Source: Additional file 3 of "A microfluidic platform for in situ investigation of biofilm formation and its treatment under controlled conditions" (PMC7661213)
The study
The authors build a microfluidic flow cell with three inlet channels merging into one chamber (3 mm wide, 180 µm high, PDMS bonded to glass). They use it to film Escherichia coli DH5α on the glass floor under laminar flow and to compare a nutrient-poor medium (modified M9) with a rich one (tryptic soy broth, TSB).

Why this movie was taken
It is the M9 recording in a set with a TSB and a two-media movie. TSB-grown bacteria, washed and resuspended in PBS, were injected through the central channel for 1 h; then only sterile medium flowed (200 µl/min per outer channel, about 25 °C). The text suggests this is the M9-perfused area of a chamber carrying M9 and TSB side by side, but the caption says only M9. Label-free bright-field, single panel, 40× objective; images were acquired every 10 min. Clock in hours printed at lower left; scale bar 100 µm.

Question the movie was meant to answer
How do the bacteria on the glass, and the area they cover, change over time in M9 under constant flow?

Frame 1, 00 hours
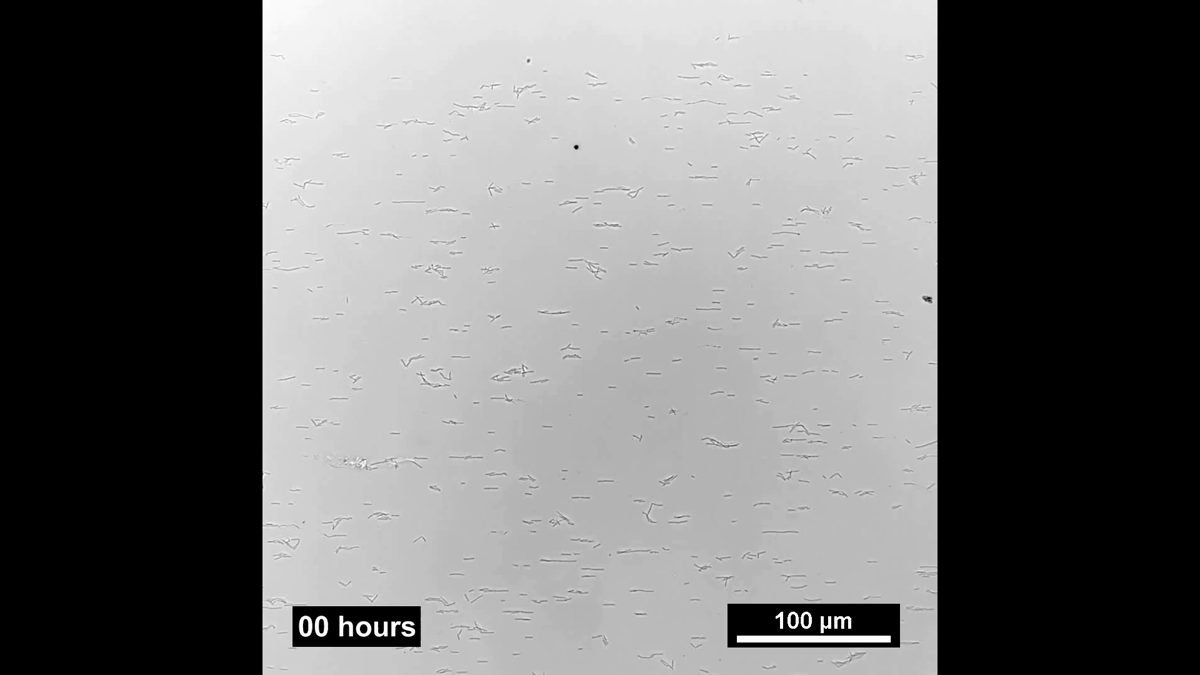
The system is a young population of E. coli DH5α on glass, where three processes set the covered area: growth and division of attached cells, detachment, and re-attachment of cells shed upstream. Adhesion begins with reversible contact and can be strengthened by surface structures such as curli or fimbriae and by secreted matrix, none of which bright-field reveals here. Sterile medium now supplies nutrients and oxygen while exerting, by my estimate from the flow rate and chamber size, roughly 0.4 Pa of wall shear. The experiment asks whether cells raised in rich TSB can adapt to lean M9 and outgrow their losses; DH5α carries thiE1 (PMC5105096, a DH5α derivative) and so needs thiamine, which makes the supplements in the modified M9 matter.

At 0 h the cells have colonised the floor only sparsely, as single rods, short chains and small V-, Y- or star-shaped groups, with about 3-4% of the glass under cells and no mature microcolonies. One larger aggregate, about 55 µm long and partly out of focus, is probably lifted off the glass. Most rods share one orientation, probably the flow axis, as expected if shear lays them down along the stream. Some thin bodies reach about 25 µm and could be filaments or unseparated chains. The typical body or chain is about 9 µm long, against 5-6 µm at the start of the companion TSB and two-media recordings, so some growth or chaining probably preceded this first image; aggregates that arrived ready-made remain possible. Attachment is sparser toward one edge, possibly the margin of the seeding stream.

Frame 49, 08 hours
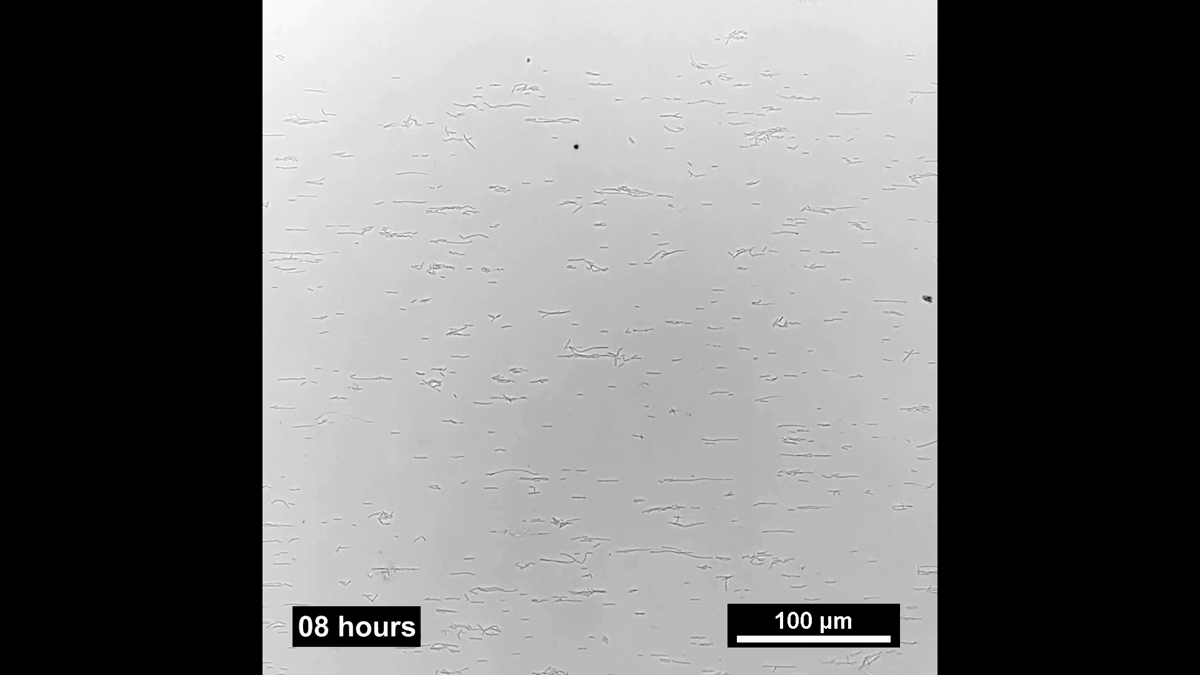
The population is growing only slightly faster than it sheds cells: the area under cells rises by about 15-20% in 8 h, from roughly 3.6 to 4.2% of the glass. Growth is confined to a subset of cells: some bodies lengthen along the shared axis into chains or filaments, one line now spanning about 75 µm, and a few groups thicken into tangles. This supports division as one source of the initial groups, though recruited cells may contribute. About two thirds of the isolated short rods (32 of 46) keep their place and size throughout, so they are firmly attached but arrested, dead or still adapting to M9. Flow itself is another candidate: in another E. coli strain on glucose M9, surface shear up to 0.08 Pa left a larger fraction of cells non-dividing and more firmly attached (PMC11263347).

Losses are abrupt and remove whole groups. A large, blurred aggregate, probably partly lifted off the glass, vanishes between 1 and 2 h, and another group shrinks after 4 h. Larger groups probably catch more drag while keeping few anchors, so growth itself may promote loss. DH5α carries recA1 (PMC5105096), making SOS-induced filamentation unlikely; delayed separation of daughters is a better guess, but bright-field cannot resolve the septa.

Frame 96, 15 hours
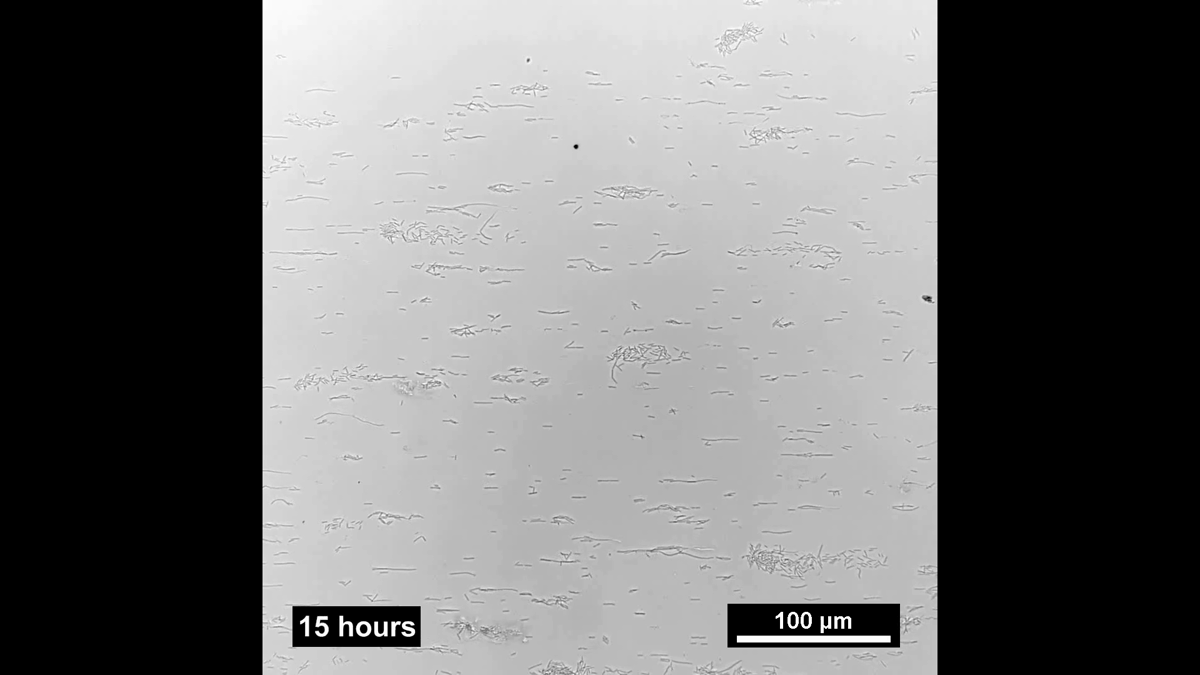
Growth is now clearly outpacing loss in a minority of lineages, which are becoming the first real microcolonies. From about 10-12 h, at least five small groups expand several-fold into patches of crowded short rods at mixed angles, the longest about 90 µm. Because gains cluster at existing groups while few rods appear on the bare glass between them, division probably dominates over recruitment. The separate short rods suggest these cells have adapted to M9 and divide more regularly than the earlier chains. Several patches lengthen mainly in the same direction along the flow axis, perhaps because daughters are dragged or re-attach downstream.

Detachment continues: two thick, partly out-of-focus tangles build up by 10 h and both vanish around 11 h, which holds total cover flat from 10 to 12 h before it rises again. The central group loses one arm while its other end grows into a microcolony. A blurred clump seen at 14 h has gone by 15 h, possibly a passing aggregate, and a raised tangle on the long left plume is shifting along the flow axis at 15 h. About 30 of 46 isolated short rods present at the start have still neither grown nor moved, so heterogeneity, rather than uniform growth, shapes the coverage.

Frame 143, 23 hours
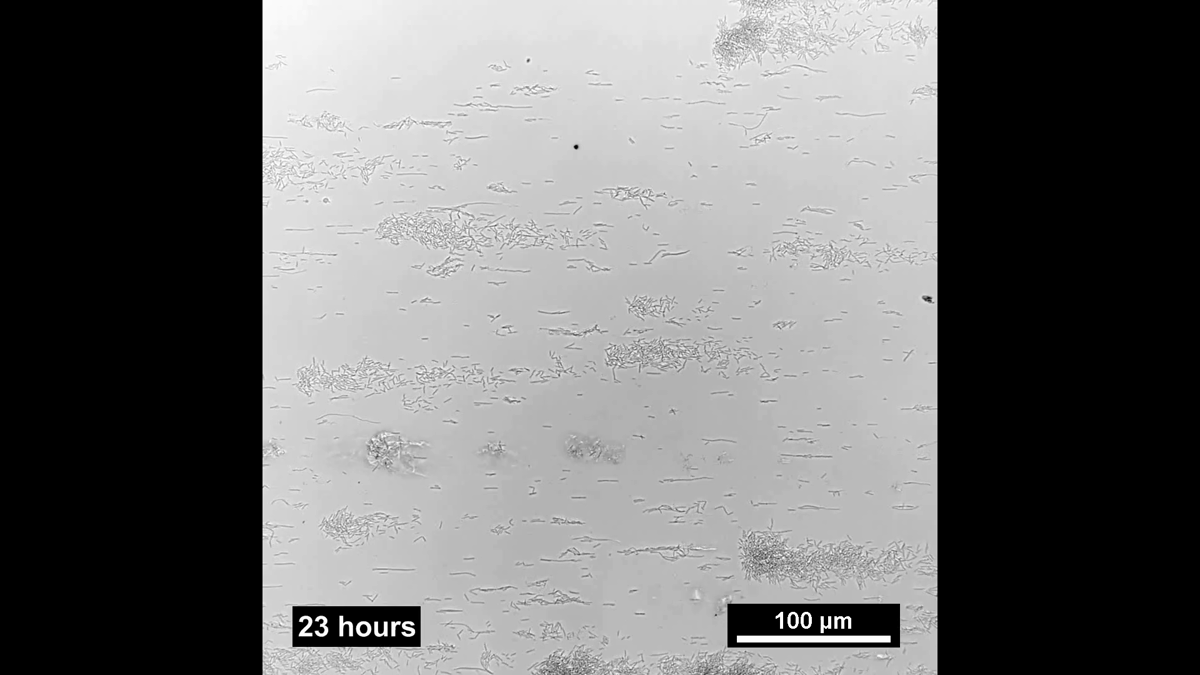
The growing lineages now drive a clear net gain in cover, as established microcolonies spread downstream into long plumes; crowded patches and plumes take up about 12% of the glass at 23 h, against about 4% at 15 h. The colony left of centre stretches from about 60 to 150 µm while its opposite, upstream end stays put. Several colonies keep a crowded head there and trail looser short rods, supporting the earlier idea that daughters are dragged or re-attach downstream. The densest heads darken, probably because cells are stacking above the first layer. One small group near the centre expands only from about 18 h, so founders start at different times. Neighbouring single rods and long filaments remain nearly unchanged.

Shed biomass shows the way the flow runs. The raised tangle from the long left plume hops downstream in steps between about 15 and 18 h, pausing beside successive groups with a blurred tail pointing the way the plumes grow, covers about 150 µm to the central colony and is then gone. It probably rolled or re-anchored on cells it met, so a detached mass can touch down repeatedly. Elsewhere one patch near the upper right is largely lost within about 10 minutes at 22 h. Blurred clumps fill a single flow lane by 22 h and are rearranged at 23 h. They are probably shed aggregates or a tethered streamer above the glass, so they should not be counted as surface growth.

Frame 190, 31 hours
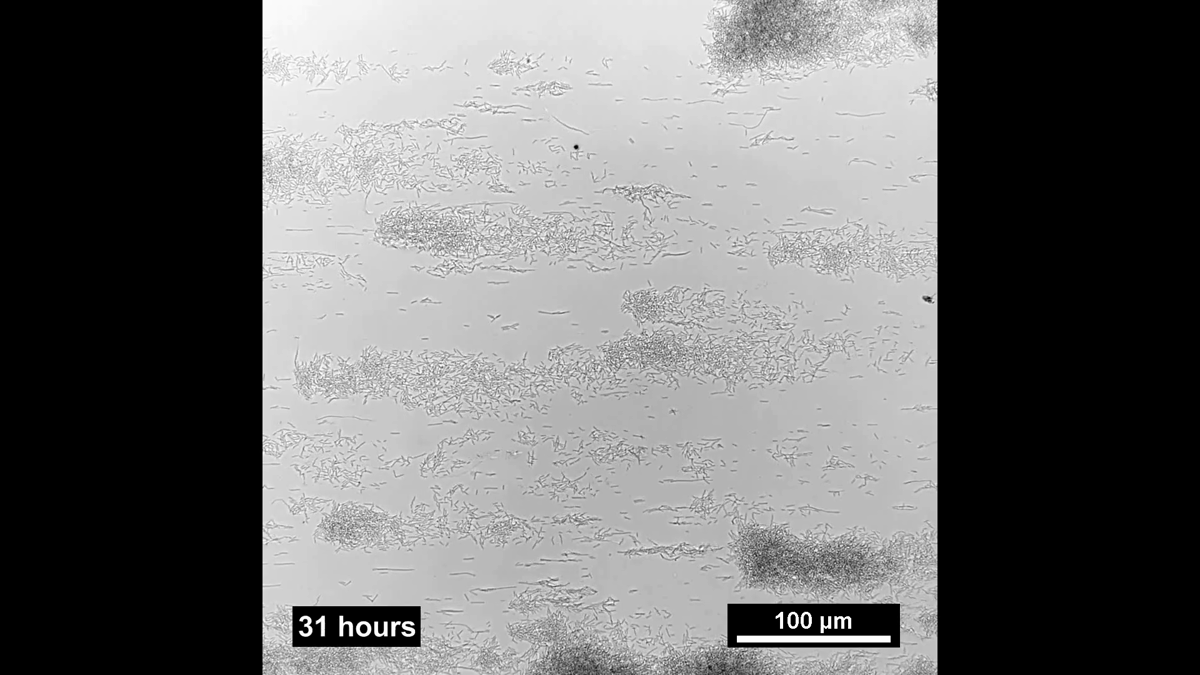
The population has moved into sustained net growth, with gains in both area and depth and little visible loss. Established colonies keep their upstream ends nearly fixed while their plumes fill in and lengthen: the left-centre colony now reaches about 190 µm, and the long left plume has joined the central colony into one band. At the lower right, darkening spreads from the head along the body, probably as daughters stack above the first layer once the glass beneath is crowded.

New territory is also founded. The blurred clumps are gone by 25 h, and scattered rods then build up in that same lane, becoming loose groups by 29-31 h. Cells shed from the clumps or from upstream colonies probably settled there and divided, so recruitment matters more than I suggested at 15 h.

Some single rods, filaments and a small star-shaped group still do not grow, even near expanding neighbours, so local medium alone is unlikely to explain their arrest.

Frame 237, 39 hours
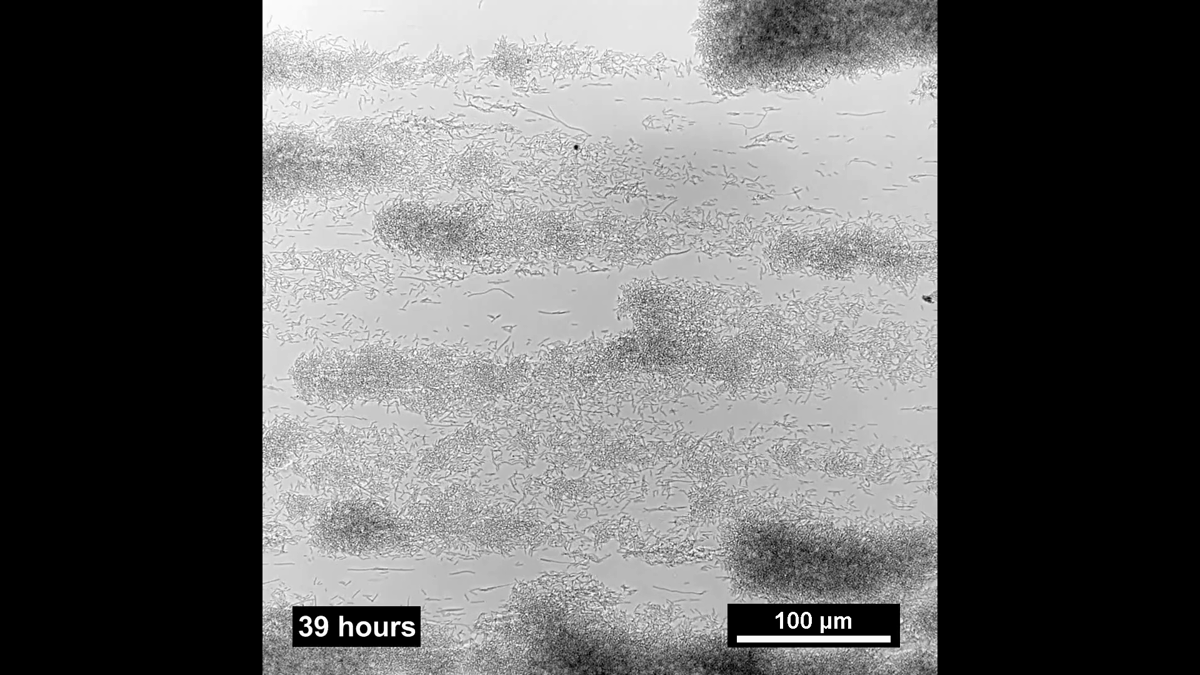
The population is shifting from separate colonies toward connected, multilayered bands, with growth and recapture of daughters well ahead of loss. The two neighbouring central heads widen until the glass between them fills by 38-39 h, and the left-centre plume reaches the colony downstream through a loose bridge of rods. The lane recolonised after 25 h thickens into an almost continuous mat, so its late settlers are clearly dividing.

The oldest colonies, at the upper and lower right, darken along most of their length but widen only modestly, and their upstream edges creep about 5-10 µm against the presumed flow. Division probably pushes cells sideways and upward there, so covered area increasingly understates biomass.

Loss remains local: a compact tangle above centre shrinks from about 35 h and leaves scattered rods. Some filaments, a V-shaped pair and the star-shaped group remain unchanged, so even 39 h has not ended their arrest.

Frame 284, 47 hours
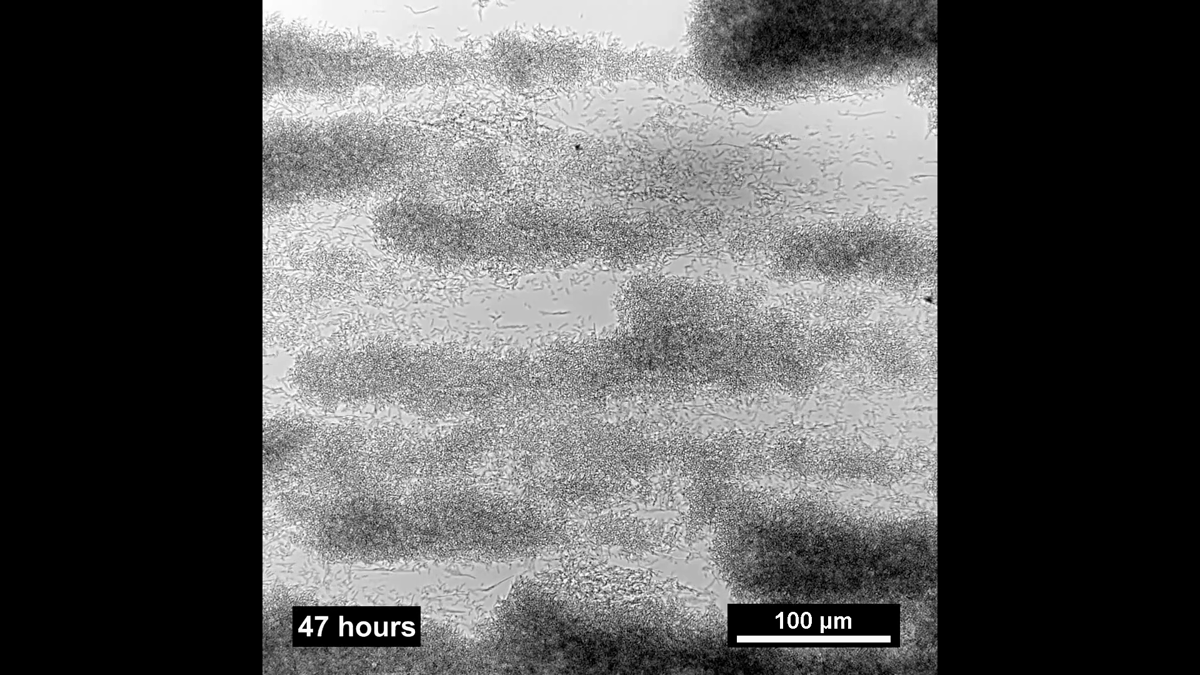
The population is closing into a nearly continuous biofilm, as growing bands widen across the flow and join. The recolonised lane becomes a denser mat, and the loose bridge of rods already linking it to the lower-right colony at 39 h packs into a crowded column by about 41-42 h. The lower-left head's dense zone extends downstream from about 50 to 150 µm, so younger layers are now probably stacking too. Upstream edges still creep only 5-10 µm, while scattered rods increase in the remaining bare lanes, probably through both settlement and division. As bare glass runs short, added cells should increasingly go into depth rather than cover.

Loss persists but is quickly offset: a coarse tangle upstream of the lower-right colony largely disappears between 42 and 43 h, and dense rods then regrow nearby. Another tangle, slightly out of focus and probably raised off the glass, swells above the bottom colony and remains attached. The V-shaped pair and a nearby filament still do not grow.

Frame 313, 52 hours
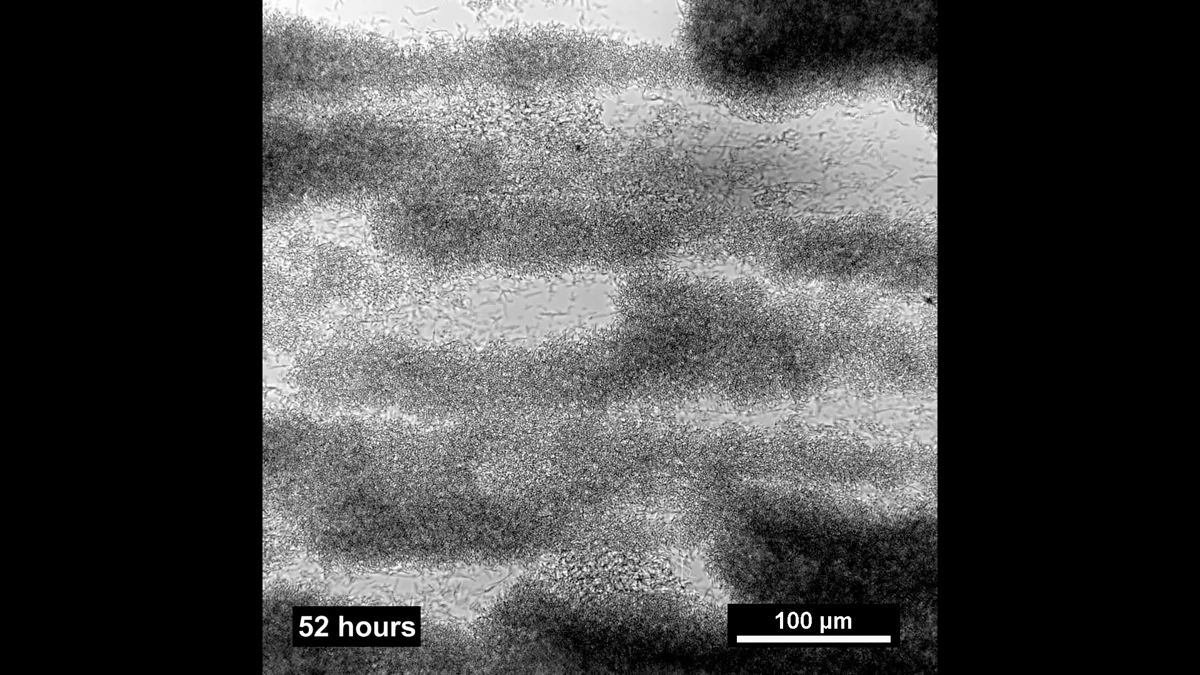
The biofilm is gaining depth faster than area, now that neighbouring bands have merged over most of the glass. The upper-left and left-centre colonies fill the gap between them by about 50-52 h, and nearly all bands darken while the remaining bare glass does not, as expected if division adds layers. The lower-left and central colonies are now dense along much of their length, so covered area is a weaker measure of biomass than before.

Pockets just upstream of some colony heads stay open. Daughters probably seldom advance against the flow, and settlers there are few or lost: rods and a filament come and go in the central pocket, and the left-centre colony's ragged margin is trimmed between 51 and 52 h.

Two coarse, defocused tangles, one above the bottom colony and one in the upper lane, expand without detaching. They are probably loose, raised cells, vulnerable to later shedding.

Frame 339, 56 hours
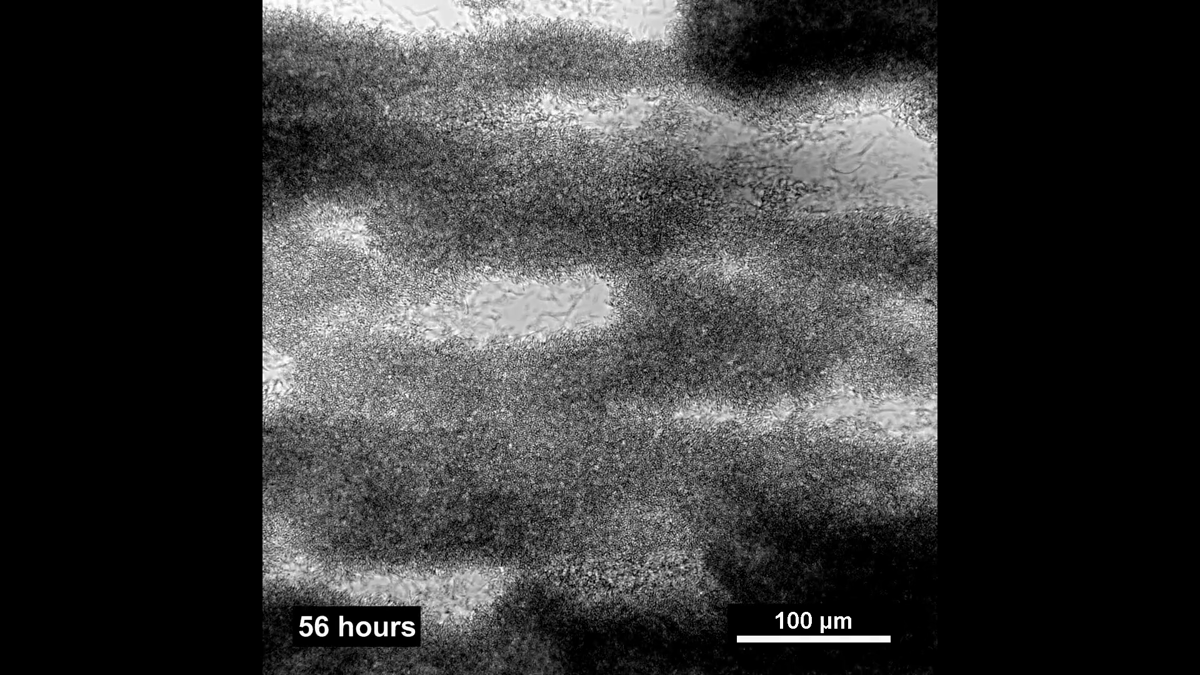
The biofilm is consolidating into a thick, nearly joined layer, with growth now going mainly into depth and into the last narrow gaps. The upper-left and lower-left bands darken along most of their length while glass in the central pocket stays bright, and the central heads lose their distinct outlines as the surrounding cells become equally dense. The two darkest colonies are so opaque that bright-field can no longer track their thickening.

The two coarse tangles diverge. The bottom one becomes finer and denser as the pocket beside the lower-right colony fills, probably because dividing cells pack it into the mat. The upper one advances over the glass until about 54 h and then shrinks, as glass reopens along its downstream part by 55-56 h, consistent with shedding of weakly held cells.

The central pocket closes steadily, from about 45 to 37 µm across, a combined advance of about 2 µm per hour from its two flanks. The colony head bordering it downstream moves only a few micrometres against the flow, so lateral crowding fills gaps faster than upstream advance does. In the upper-right clearing, rods lying on the glass blur as the focal plane leaves it, so their fading cannot be read as detachment; the clearing does stay largely open while cells nearby thicken.

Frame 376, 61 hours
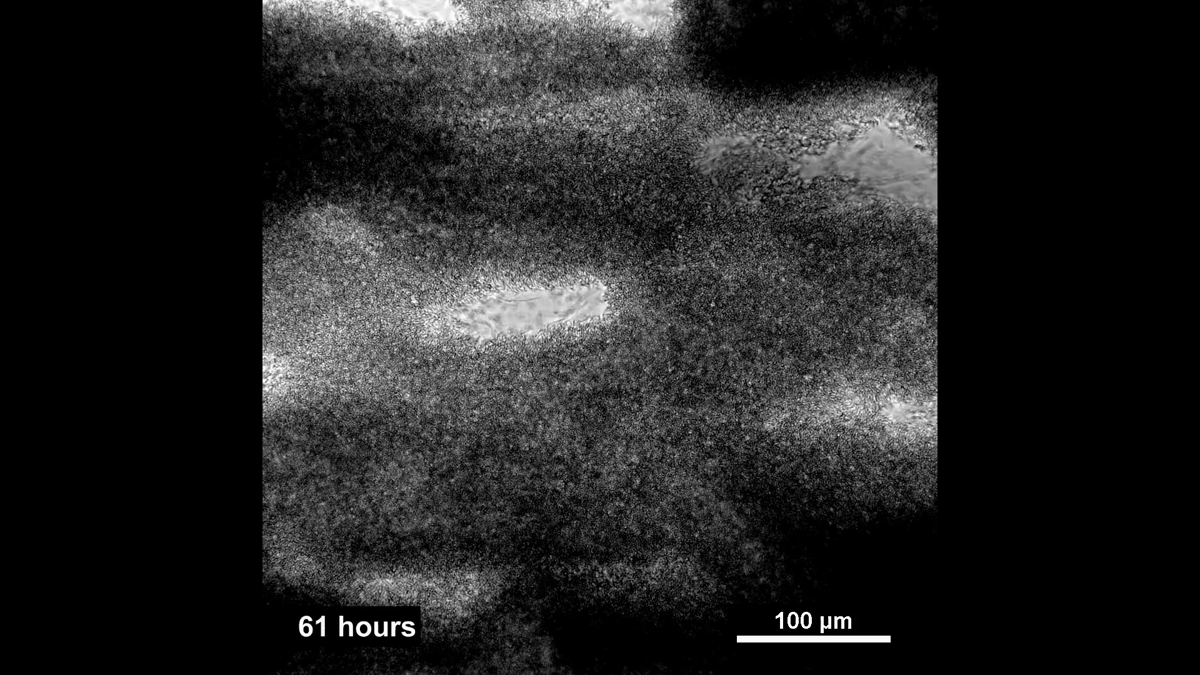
The biofilm is near confluence: growth now seals most remaining gaps while layers thicken across nearly the whole field. The upper lane and a small left pocket fill by about 59-61 h. In the lower-right lane, the narrow upstream part closes first, leaving only a short opening downstream. This fits dividing cells pressing in from both flanks. The upper-left band becomes almost opaque while glass in the central pocket and at the top edge stays bright, supporting real thickening.

The central pocket keeps narrowing at about 2 µm per hour, from 37 to 28 µm, yet its downstream edge, against the colony head, moves only about 5 µm. Upstream advance therefore remains slow. The glass reopened beside the upper tangle is largely retaken by fine cells and coarse clumps, so that loss was temporary. The upper-right clearing shrinks as coarse, probably raised clumps push in from its upstream side, but part of it stays open.

A strip along the lower-right colony's upstream flank lightens between about 58 and 60 h and darkens again by 61 h, possibly because upper layers sheared off or spread and then regrew. Cover is approaching its ceiling, but depth is not.

